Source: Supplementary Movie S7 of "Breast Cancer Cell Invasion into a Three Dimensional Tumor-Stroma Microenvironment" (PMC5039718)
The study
The authors build a microfluidic chip in which human breast cancer cells (SUM-159) in a gel "tumor" region can move into a surrounding collagen I "stroma" and on to media channels with a glass floor. They film the cells live and test what epidermal growth factor (EGF) does to their movement and shape.

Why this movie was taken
It shows cells migrating on a 2D plane (the glass), for comparison with cells inside the 3D matrix. It is a Z-projection of a fluorescence time-lapse, shown in grey as one panel. The signal is most likely mCherry in SUM-159 cells; in the paper's time-lapse method labelled cells were mixed 1:9 with unlabelled ones, so many cells may be invisible. That method used a 10x objective, z-steps of 3.45 µm and one frame per 45 min, but the interval is not stated for this movie. No clock or scale bar is visible, and whether EGF was present is not stated.

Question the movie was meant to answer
What shapes do the cells take, and how do they move, on a flat surface?

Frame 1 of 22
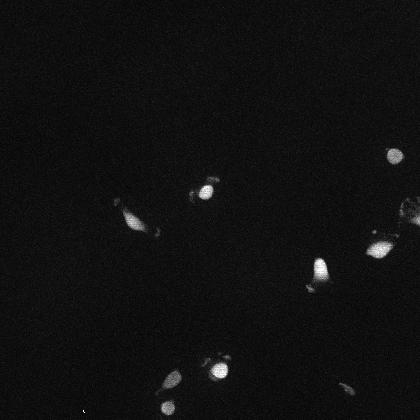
SUM-159 cells, a mesenchymal-like triple-negative breast cancer line, are sitting as scattered individuals on what should be the chip's glass floor, and they already differ in how far they have spread and polarised. On a flat surface such cells typically crawl by pushing out a thin lamellipodium through Arp2/3-driven actin assembly, gripping the glass through integrin adhesions, and using myosin II to pull the rear forward. EGF can stimulate this cycle, though its presence here is unknown. The movie asks what shapes and movements result when no collagen fibres confine the cell.

The signal, probably soluble mCherry, reports cell thickness, so the body dominates and thin lamellae nearly vanish. One cell is a spindle with a faint patch beyond each end; another tapers to a blunt tip, with a faint patch beyond its broader end. These patches are probably thicker ruffled margins joined to the body by lamella too thin to see, although shed fragments are possible. Two compact, bright bodies have similar patches around them, so they may be spread cells with domed centres. Two others look smoothly round with little or no visible margin, and could be poorly attached, in mitosis or dying. One still frame cannot show which ends lead. Gaps between cells may hold unlabelled neighbours.

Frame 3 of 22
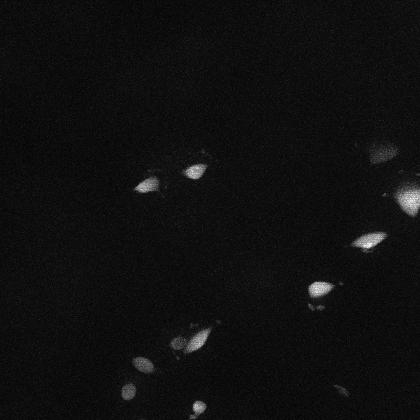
The SUM-159 cells are crawling and remodelling from frame to frame, and their direction begins to show which ends lead. The spindle cell, the two compact bright cells and the blunt-tipped cell all move toward sides where faint patches lay, so these are probably ruffling lamellipodial margins that pull the body along. The spindle cell makes this clearest: it forms a broad end with a thin arc ahead and a tapering tail behind, then advances over a body length and reorients. Both compact cells elongate as they move, supporting spread cells rather than rounded ones. The blunt-tipped cell becomes triangular, then compact again, as expected if protrusions compete before a rear retracts.

The isolated round cell flattens into a broad, dim shape, which argues against death and fits adhesion and spreading, perhaps after mitosis, although no sister is visible. More round or oval bodies now lie among the lower cells, but these frames cannot separate arrival from division. The faint sliver barely moves and may be debris.

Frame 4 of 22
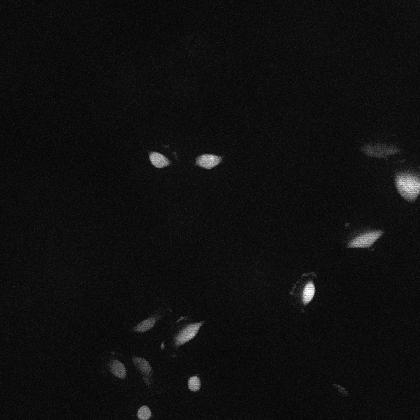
The SUM-159 cells keep crawling, but protrusion and body translocation are only loosely coupled: some cells follow their ruffling margin while others replace it and turn. The left cell of the upper pair moves about a body length toward its former faint patches and loses its taper, as expected when myosin II contraction releases the rear. By contrast, one bright cell had patches below its body, yet now shows a ruffled arc on its upper left and a narrower, brighter body lying across that arc. Probably one lamellipodium collapsed as another took over. The earlier rule that patches predict direction therefore needs softening.

The lower spindle cell moves sideways rather than along its long axis, so body elongation does not define the direction of travel here. Several cells shift upward while the sliver stays put, arguing against stage drift; a shared cue is possible but untested. A round cell appears at the lower edge, probably by migrating in.

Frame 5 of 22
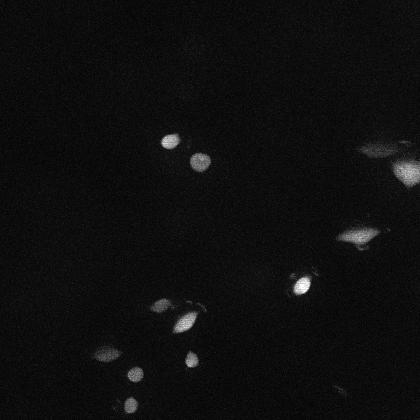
The SUM-159 cells mostly advance where a ruffling margin was already in place, so protrusion often does set direction over one interval. The bright cell that replaced its lamellipodium now moves toward the new arc, supporting last note's turn. The left cell of the upper pair, the small dim cell beside the lower spindle and the spindle itself also shift toward their earlier margins; the spindle now has fresh arcs ahead.

Roundness proves a poor guide to motility: the isolated round cell below the spindle travels over a body length and gains a blunt point at its front, so poor attachment or death looks unlikely for it. The right cell of the upper pair instead nearly stops and becomes a smooth disc. Its signal falls by about a fifth while its area hardly changes. Mitotic rounding should stack the label and brighten the cell, and flattening should widen it, so neither fits well; loosening from the glass, beyond the best-imaged depth, is a guess. No division is visible.

Upward movement remains common, though one lower-left cell rounds and appears to shift downward. Tracking among those neighbours is tentative.

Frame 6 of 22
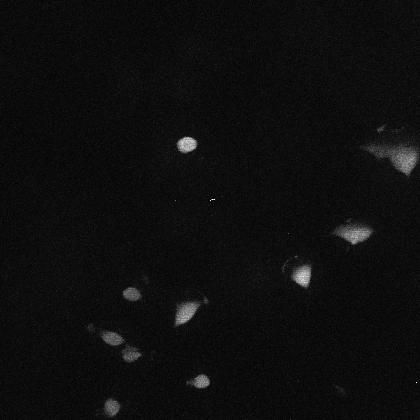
The SUM-159 cells with the clearest front-rear polarity keep crawling steadily, while the small compact cells turn more freely. The bright cell advances behind its arc, now a thin fan ahead of a wedge-shaped body with a pointed rear; the lower spindle also becomes a broad-fronted wedge. This fits a sustained lamellipodium with myosin II narrowing the tail, although neither protein is imaged.

The small dim cell beside that spindle probably moves away from its former faint patch, and the lower round cell reverses over a body length, so its blunt point did not mark a stable front. Downward travel also weakens the idea of a shared upward cue.

Only one cell remains where the upper pair was. It carries about one cell's worth of label, not two, so overlap is unlikely and the disc-like cell has probably detached or lysed, reopening poor adhesion as an explanation for its rounding; the tiny bright specks may be detector noise, so they are weak evidence of lysis. At the right edge, two cells now touch or overlap without evidence of fusion.

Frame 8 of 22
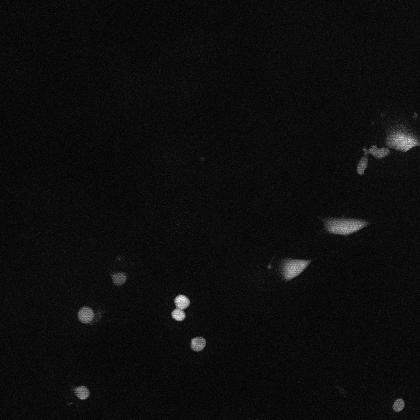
Two SUM-159 cells appear to divide on the glass, a mesenchymal crawling state giving way to rounding, cytokinesis and, in one case, early respreading. At the right edge, the dim tapered cell first becomes a smooth ball, more than twice as bright as its spread form and about a third smaller in area, then two slender bodies meeting at a point, probably daughters. The lower spindle cell compacts while still showing a ruffled arc, then is replaced at the same site by two smaller, round, touching bodies, as expected soon after furrowing. No chromosomes are labelled, so this rests on shape, position and brightness.

The remaining upper cell becomes a larger, dimmer disc and then disappears, echoing its former neighbour. Neither brightened and shrank before vanishing, as the dividing edge cell did, so mitotic rounding is unlikely. Both probably detached, though sudden lysis would look alike; a tiny faint residue stays where the first disc sat, as adhesion remnants might.

Meanwhile the bright wedge and its upper neighbour creep leftward, tapering behind. One lower-left cell is no longer distinguishable, probably because it lies partly beneath a rounded neighbour, where a faint shoulder shows.

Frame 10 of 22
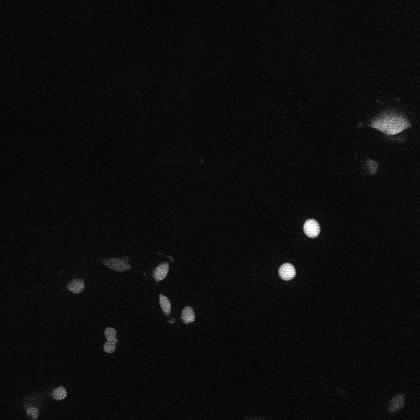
The lower spindle cell's division is now well supported: its daughters respread and part, each with ruffled patches at its outer end, so each probably forms a lamellipodium away from the old cleavage plane and crawls off. In other cells such opposed pulling thins the last cytoplasmic bridge, but ESCRT-III makes the final cut and high tension can delay it (PMC9730121); no bridge is resolved here.

Both leftward-crawling bright cells first stretch into tapered shapes, then abruptly become smooth, very bright balls with no visible margins. Each covers only about 60% or less of its former area yet keeps the same total signal, so the label has been stacked into a taller cell rather than increased. Mitotic rounding by retraction and cortical tension is the likeliest cause; detachment or early death remains possible until they split. Their near-synchrony may mean they are sisters. The discs that vanished earlier never brightened in this way.

At lower left, a new touching pair suggests another division, but its parent is uncertain. Near the edge, only one daughter stays clearly separate; the other may lie against or beneath the bright neighbour.

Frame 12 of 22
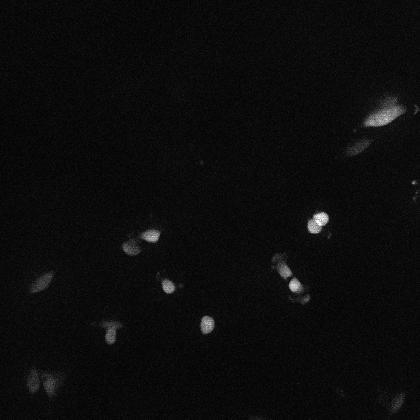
Both bright balls complete division, which confirms mitotic rounding and rules out death or permanent detachment. Each has become two smaller touching spheres by the next frame. One frame later the lower pair is already respreading while the upper pair stays round, so their near-synchrony is loose. The lower daughters form ruffled patches at their outer ends, repeating the pattern of the earlier division. Probably actin assembly and adhesion resume first away from the cleavage site, as cortical tension relaxes. Both daughters also dim while the pair keeps nearly all its label, fitting cells that become thinner as they flatten.

That outward polarity need not last: the earlier division's lower daughter loses its outer patch, gains one facing its sister and moves that way, correcting my expectation that both would crawl off. Its sister keeps advancing.

At lower left, one body of the touching pair becomes a dim, broad arc against its still compact partner, as expected if one daughter respreads first, although a single cell with a fan-like lamellipodium is possible. Below it, a compact cell passes over a dim, spread one and the two then lie side by side; both were visible two frames ago, so this is overlap, not division.

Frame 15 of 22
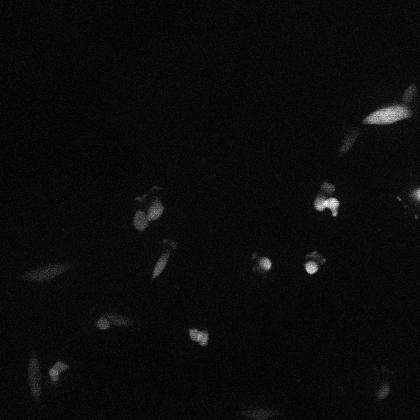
The SUM-159 population keeps alternating between crawling and dividing. One dim cell at lower left retracts into a disc about twice as bright as its spread form, then becomes a small lobed cluster, probably newly formed daughters. Absolute brightness therefore does not identify mitosis, because cells carry different amounts of label, but brightening relative to the same cell's earlier state accompanies rounding. The smooth oval cell at lower centre becomes two touching bodies with a bulge between them, then a tighter lobed cluster. Its total label hardly changes, so cytokinesis and lobing of a single cell cannot be separated.

Separation timing varies. The lower daughter pair crawls several cell widths apart, one daughter swinging its ruffled margin from below to above its body, as if new protrusions replaced the cleavage-set front. The upper pair stays in contact despite opposing protrusions, perhaps because abscission or adhesion lags.

A dim cell emerges above the bright edge spindle, possibly the missing daughter. Specks at the right edge precede a bright body entering behind them, favouring ruffles over debris. At lower left, the dim arc draws out into an elongated cell beside its round partner, so two daughters now look likelier than one fan-bearing cell.

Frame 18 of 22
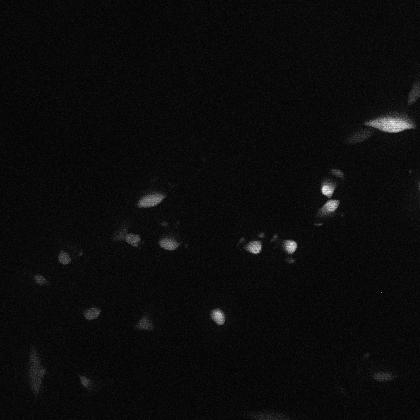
Cell division keeps interrupting crawling in the SUM-159 cells. The dim spindle at far left retracts into a ball, becomes two touching bodies with a smaller lobe, then two separated smaller cells, the movie's most complete mitotic sequence. If frames are 45 min apart, it takes about two hours. In the same two frames a dim cell below the upper-left crawler rounds into a disc and becomes two small bodies, one of which then spreads. The lower-left pair has parted into two cells, each with roughly half the pair's label, confirming that division, and the lobed cluster resolves into a cell moving away and a bump against the vertical spindle, probably its sister.

Separated daughters choose fronts independently: the right one of the lower bright pair stretches into a spindle with margins at both ends, keeps the left margin, then crawls back toward its sister and shortens. This fits one protrusion winning and the rear retracting. The upper pair still meets at a point, but both now have outward margins; the lower daughter loses its bleb-like lobe and elongates.

The lower-centre lobes merge into one smaller oval with little loss of label. A daughter has therefore probably not left; a lobed single cell, furrow regression or overlap remain possible.

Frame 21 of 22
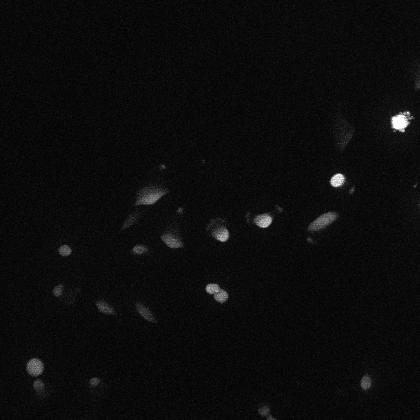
Crawling and dividing SUM-159 cells now share the field with one whose blebbing could mean death. The bright edge spindle collapses into a very bright ball with a fringe of small blebs, grows large lobes, then loses the largest. Earlier mitotic balls were smooth, so apoptosis, in which caspase-cut ROCK1 drives contraction and blebbing (PMC8087448), is a candidate. Abnormal mitosis is another, because healthy dividing cells also bleb (PMC6414319), and no fragment is left behind.

The lower-centre cell becomes a smooth sphere, then two touching bodies. A second division this soon is implausible, so its earlier lobes were probably a single cell or a regressed furrow. At the lower edge, a dim spread cell rounds into a ball about three times brighter and then becomes two bodies. The lower-left vertical spindle shortens into a brighter disc, probably premitotic, uncovering a small dim cell beneath it, probably the sister last seen against its flank.

The upper daughters finally part after the lower one stretches away from their pointed contact. The upper then becomes compact and bright, consistent with recoil once a bridge or adhesion gives way. Both lower bright daughters travel leftward and upward behind ruffled margins; the right one first extends into a spindle, then contracts.

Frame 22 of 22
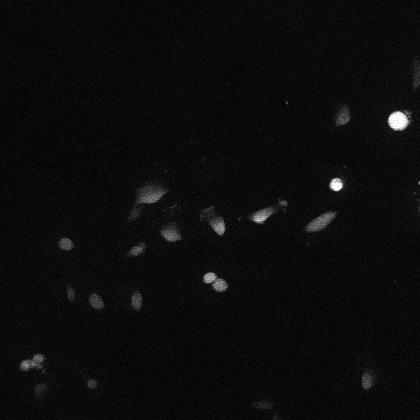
The SUM-159 cells end the movie still crawling and dividing. At lower left, the disc suspected of being premitotic splits into two touching bodies with smaller lobes, fitting late cytokinesis with cortical blebbing, although fragmentation is possible. The lower-centre daughters stay round and in contact but are more sharply separated, so they have not yet respread; the lower-edge pair has already parted, and the daughter fully in view has dimmed and flattened.

The very bright edge cell loses most of its lobes and becomes a larger, smoother sphere. It is only about as wide as when it first rounded and keeps roughly the same label, so it has probably drawn its lobes back in; swelling is not needed to explain it, and gross membrane rupture is unlikely. Blebs are thought to retract when an actin cortex re-forms inside them (PMC4632591), so a working cortex, and recovery from abnormal mitosis, are plausible, but death is not excluded. The upper daughter also rounds further and loses its margin; simple recoil now seems insufficient, and detachment or early death is plausible.

The left lower bright daughter still follows its ruffled front up and left. Its sister elongates between opposing margins, the right one now stronger, probably reopening the competition over direction. On glass, shape is therefore transient, changing with protrusion, retraction and division.

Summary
SUM-159 cells on what is probably the chip's glass floor repeat a cycle of protrusion, advance and rear retraction, interrupted by division. The frame interval is not stated; at 45 min, the movie would span about 16 h. In frames 1–6 scattered cells crawl, mostly behind ruffled margins, but some replace one front with another and turn. Arp2/3-driven actin assembly, integrin adhesion and myosin II probably drive this, though none is labelled. Two upper cells become discs and are gone by frame 8. Neither brightened and shrank before vanishing, as mitotic cells here did, so they probably detached.

Division first appears by frame 8 (about 5 h). Two bright cells round by frame 10 (about 7 h) and split by frame 11. Many daughters respread, form fronts and move apart by frames 12–18 (about 8–13 h), while further cells divide at far left, upper left, lower centre, the lower edge and lower left (frames 14–22). About eleven probable divisions can be counted. By frame 21 (about 15 h) a bright edge cell has rounded and blebbed; its fate is unresolved. Division and entry of new cells raise the number of visible cells from about ten to more than twenty, while crawling continues.

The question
The movie answers the question partly. The cells are spindles, wedges with a broad ruffled front and tapered rear, compact bodies with faint margins, discs and balls. Individual cells switch among these shapes, so shape is transient. Motion looks mesenchymal and lamellipodial: bodies usually follow a ruffled margin (frames 3–6), with tails retracting, but turns, reversals and sideways travel also occur. For most cells that could be tracked, net displacement was about half to nine-tenths of the path travelled; for the lower-centre cell it was about a third. Daughters repeat this behaviour (frames 12–22). Many round cells are mitotic (frames 10–12), so roundness alone should not be read as amoeboid migration; a cell brightening relative to its own earlier state, with little loss of total label, is a better sign of rounding. The study's companion movies fit a flat-surface style: a fixed cell on the 2D substrate spreads a broad fan ahead of its nucleus, whereas cells in the matrix carry branched or knobby protrusions. Without a scale, stated interval or EGF status, speed, EGF response and the size of the effect of dimension cannot be judged, and thin lamellae are largely invisible.

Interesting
First, several new daughters formed margins away from the cleavage plane (frames 9–15), but some later turned toward their sister. Division may set a temporary polarity axis that competing protrusions then erase. I am fairly confident of the pattern, less of the cause. Imaging F-actin, Rac activity and a chromosome marker at short intervals would test it.

Second, many cells drifted upward or leftward while a faint sliver, possibly debris, stayed nearly still. This may reflect a chemical gradient, flow or invisible neighbours. Confidence is low to moderate, because some cells reversed. Tracking all cells, with EGF uniform, reversed or absent and all nuclei labelled, would separate these explanations.

Third, the bright edge cell rounded, blebbed, then drew in most of its lobes and returned to about its first rounded size while keeping roughly the same label (frames 19–22). It could be dying, or recovering from abnormal mitosis. Confidence in either is low. Longer filming with caspase, membrane-integrity and chromosome markers would decide.

